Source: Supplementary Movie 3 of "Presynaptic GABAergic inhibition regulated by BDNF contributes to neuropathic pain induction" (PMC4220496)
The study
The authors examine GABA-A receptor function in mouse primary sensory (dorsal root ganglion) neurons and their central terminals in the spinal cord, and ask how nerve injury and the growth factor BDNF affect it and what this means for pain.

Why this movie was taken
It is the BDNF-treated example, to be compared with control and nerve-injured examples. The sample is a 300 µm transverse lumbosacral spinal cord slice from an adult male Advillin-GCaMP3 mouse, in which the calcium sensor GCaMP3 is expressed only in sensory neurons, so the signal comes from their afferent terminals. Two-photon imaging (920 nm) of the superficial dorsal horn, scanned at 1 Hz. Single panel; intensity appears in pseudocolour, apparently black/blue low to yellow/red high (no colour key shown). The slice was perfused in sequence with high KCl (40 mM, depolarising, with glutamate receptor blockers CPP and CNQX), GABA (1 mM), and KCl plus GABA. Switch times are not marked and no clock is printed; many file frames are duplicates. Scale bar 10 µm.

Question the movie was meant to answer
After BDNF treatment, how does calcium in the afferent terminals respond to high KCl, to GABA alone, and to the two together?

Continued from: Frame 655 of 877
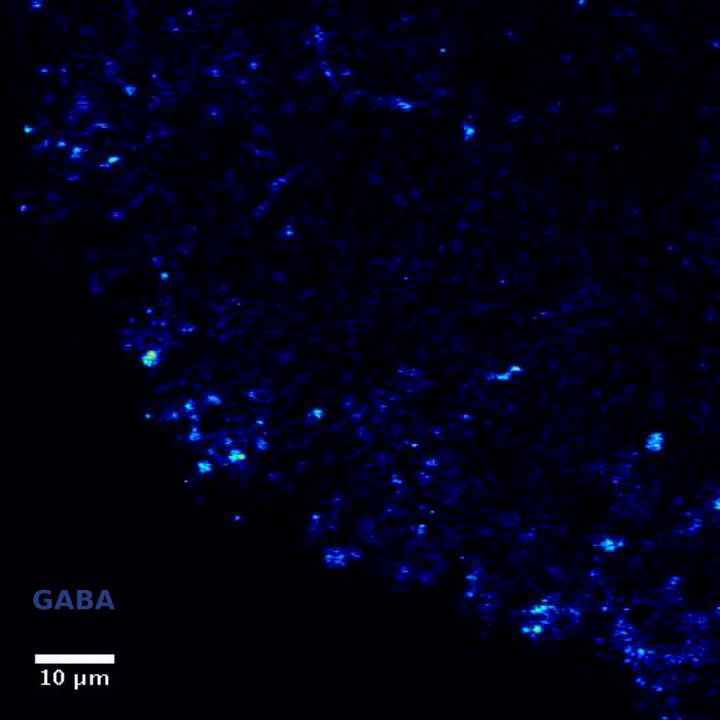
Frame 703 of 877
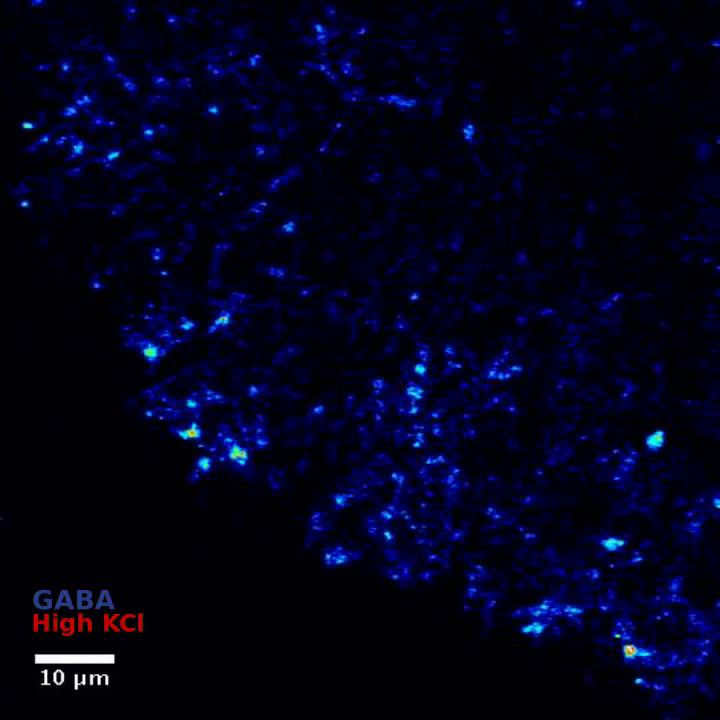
With GABA still present, high KCl is now driving calcium into the afferent terminals, so GABA does not abolish the response. The KCl label joins GABA's by frame 663, but the endings hold near rest through 679. A row of boutons on the deep side of the plexus emerges faintly at 687, brightens at 695 and stays raised at 703, when puncta around it and several border endings also climb, some steeply. Familiar endings remain in place, so focus drift is an unlikely cause.

The leading row responds about as soon after the label as it did to KCl alone, but recruitment beyond it is slower. Forty frames after the label the plexus has reached under a fifth of its first KCl peak, against more than half then. Opened GABA-A receptors could cause this by shunting the membrane and helping to inactivate sodium channels, and GABA-B receptors, if unblocked, could restrain calcium channels; slower wash-in could also delay it. The entry that still occurs could reflect weakened GABA-A control after BDNF, receptor desensitisation during the GABA lead-in, or strong KCl drive. The plexus is still filling, so only its eventual peak can show partial inhibition.

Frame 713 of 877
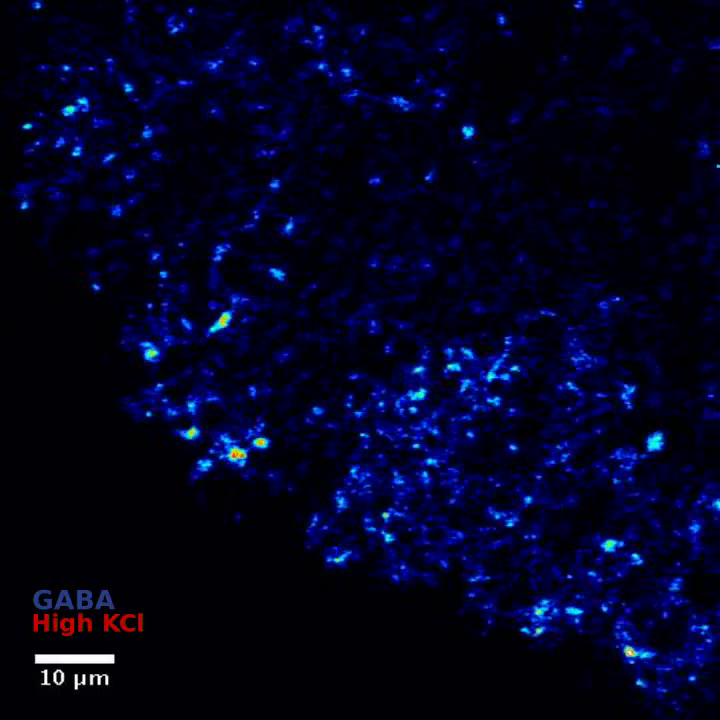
The afferent terminals keep loading calcium despite GABA, and the KCl response is spreading from the leading row into most of the plexus. The row holds its level while boutons beside it rise from frame 708. Branches toward the plexus's far side follow faintly by 711 to 713, and a beaded string nearer the border also fills in. This stepwise spread fits potassium accumulating and bringing less excitable arbors to the threshold of their calcium channels, as in KCl alone. It lags, however: at frame 713 the plexus is at about two fifths of its first KCl peak, whereas the same interval after the KCl label it had reached nine tenths. GABA-A receptors may thus be slowing recruitment through shunt or channel inactivation without preventing widespread entry, although slower wash-in would look similar. The peak may not have been reached.

Endings along the border differ: two climb steeply, one beside the brightest group by 713, while another peaks near 708 and then falls, probably through local inactivation or clearance. The deepest tissue stays mostly quiet, as it did early in the first KCl response.

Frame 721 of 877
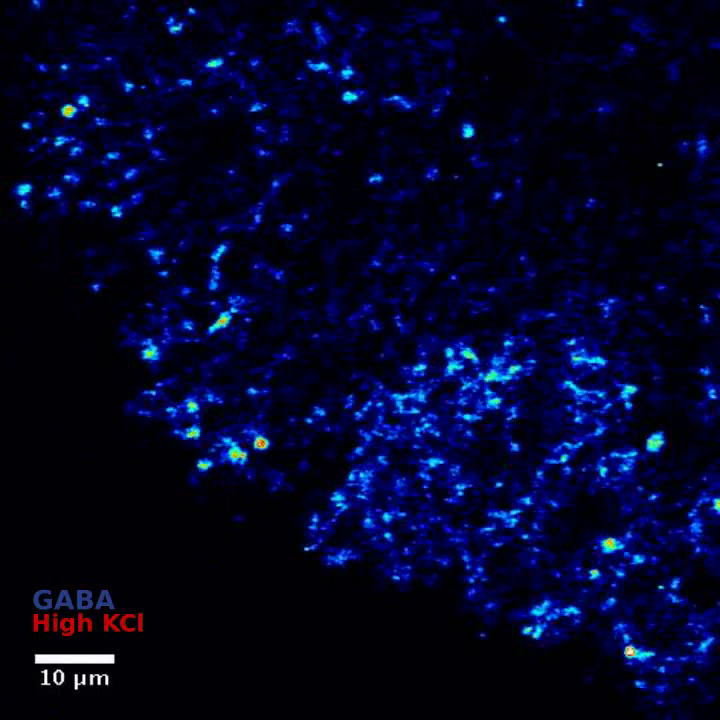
The afferent terminals are still gaining calcium with GABA and high KCl both present, and the plexus inside the border is again close to continuous. Its leading boutons strengthen by frame 716 and hold, while the far-side branches, only faint before, climb through 716 to 720 into distinct beaded strands. As labelled endings load, dark gaps about a cell body wide stand out, as under KCl alone, probably unlabelled neurons or glia.

The fill still trails the first response: at frame 721, as the labels are about to go off, the plexus is at about two thirds of the KCl peak, which KCl alone had reached fully by this stage. Even so, the late-recruited far side has joined in. If GABA-A receptors were strongly shunting these axons, the least excitable branches should have failed, so their recruitment argues against strong inhibition. The lag leaves room for partial inhibition, and desensitised receptors or strong KCl drive remain possible.

Along the border, a short axon segment loads by 716 and stays raised, and a small bouton lights by 720. A few isolated endings dim, so local clearance or inactivation continues.

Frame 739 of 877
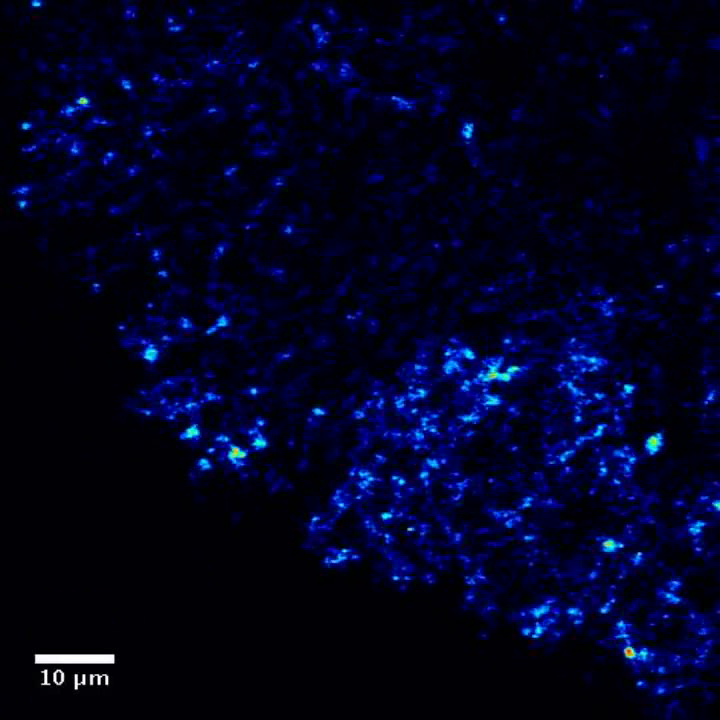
The afferent terminals reach their calcium peak just after the GABA and KCl labels go off, then begin to recover. With the labels gone by frame 723, the plexus still brightens to a peak at about 729: its far-side branches strengthen to about 727–730, and a large bouton beside the dark gap peaks near 725. Potassium probably lingers in the tissue and keeps calcium channels open, although loss of a GABA shunt could add to this late rise. The whole plexus then falls from 733 to 739 as repolarisation presumably lets extrusion win.

Unloading is again uneven. A short axon near the border and a bright bouton deeper along it fade sharply, while the leading plexus boutons stay prominent. The far-side diagonal strand also persists at 739, although it was recruited late.

The peak fills much the same plexus as KCl alone, but reaches about 80% of the first rise and comes some ten frames later relative to the KCl label. GABA therefore did not block the response after BDNF. The shortfall is what partial inhibition would produce, but a weaker second KCl response, slower wash-in or focus drift could produce it too, so it cannot be credited to GABA from this slice alone.

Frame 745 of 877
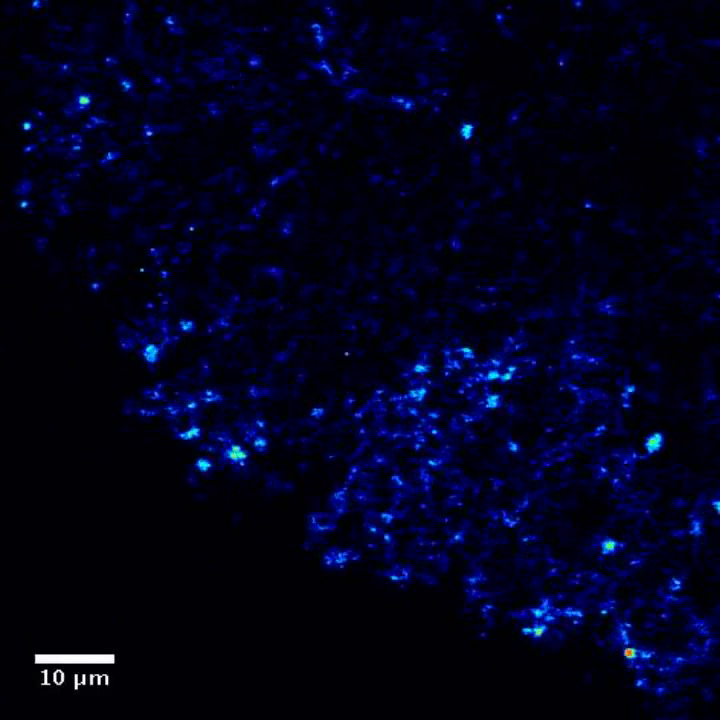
The afferent terminals are clearing the calcium loaded under KCl plus GABA, and the plexus is breaking up into separate boutons. Its weaker strands fade steadily from frame 739 to 745, as its mean drops from about half to a quarter of the first KCl peak. The far-side diagonal strand thins by 740, is dim by 743 and is almost lost at the end, while the early-loading boutons on the deep side dim but still stand out. Early loaders therefore tend to clear later in this challenge, though only by a few frames, and thin branches may simply extrude calcium faster or start with a smaller load.

The large endings on the plexus's far side fall too, towards their own bright resting level, so they report clearance rather than a fixed signal. One border bouton, the ending that flashed between stimuli, stays high, which makes bleaching or general focus loss an unlikely cause of the decline.

The plexus reaches this thinned state about as long after the labels went off as it did after KCl alone. Repolarisation and extrusion therefore still work after a second challenge, so the terminals' large response with GABA present was reversible rather than a calcium overload from failing endings.

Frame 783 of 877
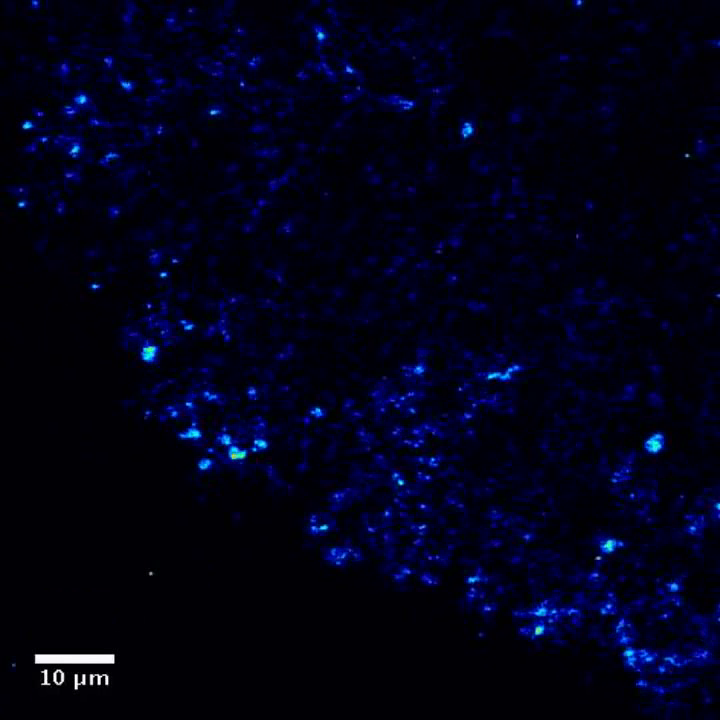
The afferent terminals are finishing their recovery from KCl plus GABA, with calcium extrusion slowing as they near rest. The leading boutons on the plexus's deep side, the last group still prominent, fade mostly between frames 745 and 764, and the remaining small puncta then change little through 783. This quick-then-slow course resembles the recovery after KCl alone, so pumps and exchangers probably still work well after the second load.

The brightest border ending at 745 falls too, but not smoothly: its calcium rebounds abruptly around frames 751, 761 and 775, each time fading within several frames. It is the ending that fired isolated transients between the stimuli, so this is probably repeated spontaneous activity on top of clearance, made more frequent by residual depolarisation, while its neighbours only unload.

One short strand at the plexus's deep edge resists the trend, staying bright from 758 to 783 while its neighbours clear. It is probably the same segment that came into view before the combined challenge, so it more likely holds resting sensor than leftover KCl calcium. The large far-side endings hold nearly steady, which argues against bleaching as the main cause of the decline.

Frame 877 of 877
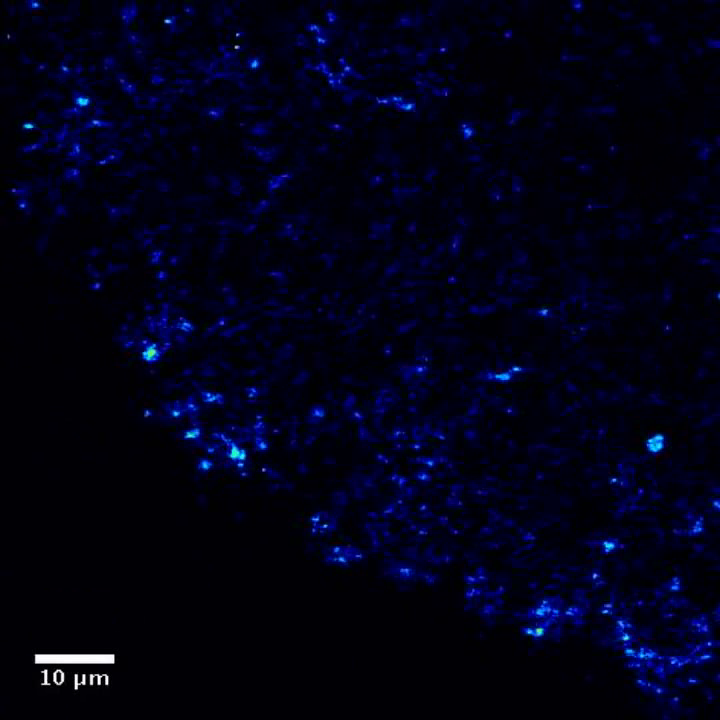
The afferent terminals have returned to low, nearly stable calcium after KCl plus GABA, and no delayed rise follows across the population. Small puncta in the plexus thin only slightly by frame 877, consistent with the last slow extrusion, while the large ending beyond it holds its signal. The border bouton that had been firing alone flashes once more at frame 791 and then stays quiet. A pair of border boutons strengthens around frames 799 to 814, then settles by 846. As no neighbouring group joins in, local activity or slight movement is likelier than a response to the drugs. The short strand deep to the plexus stays visible to the end, so it probably holds resting sensor rather than an uncleared KCl load.

Over the whole movie, KCl loaded the terminals reversibly, GABA alone raised no clear shared calcium signal, and KCl with GABA still raised the plexus to about 80% of the first response, some ten frames later. Inhibition is therefore partial at most. Weakened GABA-A control after BDNF could explain this, but receptor desensitisation, strong KCl drive, drift and the fixed stimulus order all affect the comparison, which needs the control and injured slices.

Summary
Sensory afferents end in the superficial dorsal horn, where depolarisation opens calcium channels and triggers transmitter release. GABA-A receptors normally restrain this, in other work by shunting the membrane and inactivating sodium channels [PMC5105942]. GCaMP3 reports the terminals' calcium.

The terminals rest from frame 3; frame 1 is an out-of-sequence copy of frame 153, so its brighter clusters are not a starting transient. The KCl label runs from about 61 to 119. Calcium rose in scattered boutons and beaded axons, then across the plexus inside the border, peaking at about 117. About four fifths of the rise had cleared by 147, probably through repolarisation and extrusion, and calcium stayed low through 325. GABA alone (label 363–405, and again from 633) produced no clear shared rise. With KCl added at about 663, the terminals loaded from about 687, peaked at about 729, just after the labels went off, and had largely recovered by 783. Calcium was low at 877. Slight focus shifts near frames 177, 430, 493 and 640 changed which endings were in view. Frame numbers are not elapsed seconds.

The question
KCl raises calcium widely and reversibly (frames 85–117). GABA alone changes the plexus by only about 2% of the KCl response, which is not separable from baseline drift (363–405, 633–655). Together they raise the plexus to about 80% of the KCl-alone rise, some ten frames later (687–729). GABA does not abolish the KCl response after BDNF.

The companion slices make this informative. Measured over the whole field, the combined response was about a third of KCl alone in the uninjured slice, about nine tenths in the injured slice and about three quarters here; bouton by bouton it was roughly 0.1, 0.8 and 0.5. The BDNF slice thus lies between the two, closer to the injured one, as weakened GABA-A inhibition would predict. In other work, nerve injury reduces GABA-A conductance in afferents and diminishes presynaptic inhibition [PMC7795800]. These values come from display intensity in one slice per condition, with a fixed stimulus order and no repeat of KCl alone, so they rank the slices but do not give the size of the loss.

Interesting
First, neighbouring boutons load and clear at different times, and their order repeats: across about 160 boutons, early recruits to KCl were also early with GABA present, and slow clearers stayed slow. That points to stable local properties such as excitability, calcium channels, extrusion or solution access. Almost all (93%) were recruited later the second time. I am confident of the repeat, not its cause; subtype markers, channel blockers and a dye reporting solution arrival would test it.

Second, the reduction was uneven. Two isolated deep boutons reached only about a third to a half of their first KCl response with GABA present, while a short axon near the border and some large endings matched or exceeded theirs. GABA control may persist in particular afferents. Confidence is low, given focus shifts and stimulus order; reversing the order and adding a GABA-A antagonist would help.

Third, one border bouton produced isolated calcium transients without any neighbour (frames 177, 195, 277, 291, 603, 625, 673, and several from 751 to 791). It was also the first to brighten around the start of KCl. This is probably spontaneous firing in an unusually excitable ending, though a damaged one could behave similarly; blocking sodium channels would separate spikes from local calcium leak.

Fourth, the largest border bouton rose only modestly with KCl and vanished between 639 and 653, during a focus shift, without returning. Its loss from view is clear, rupture a guess; z-stacks with a calcium-insensitive axon label could decide.

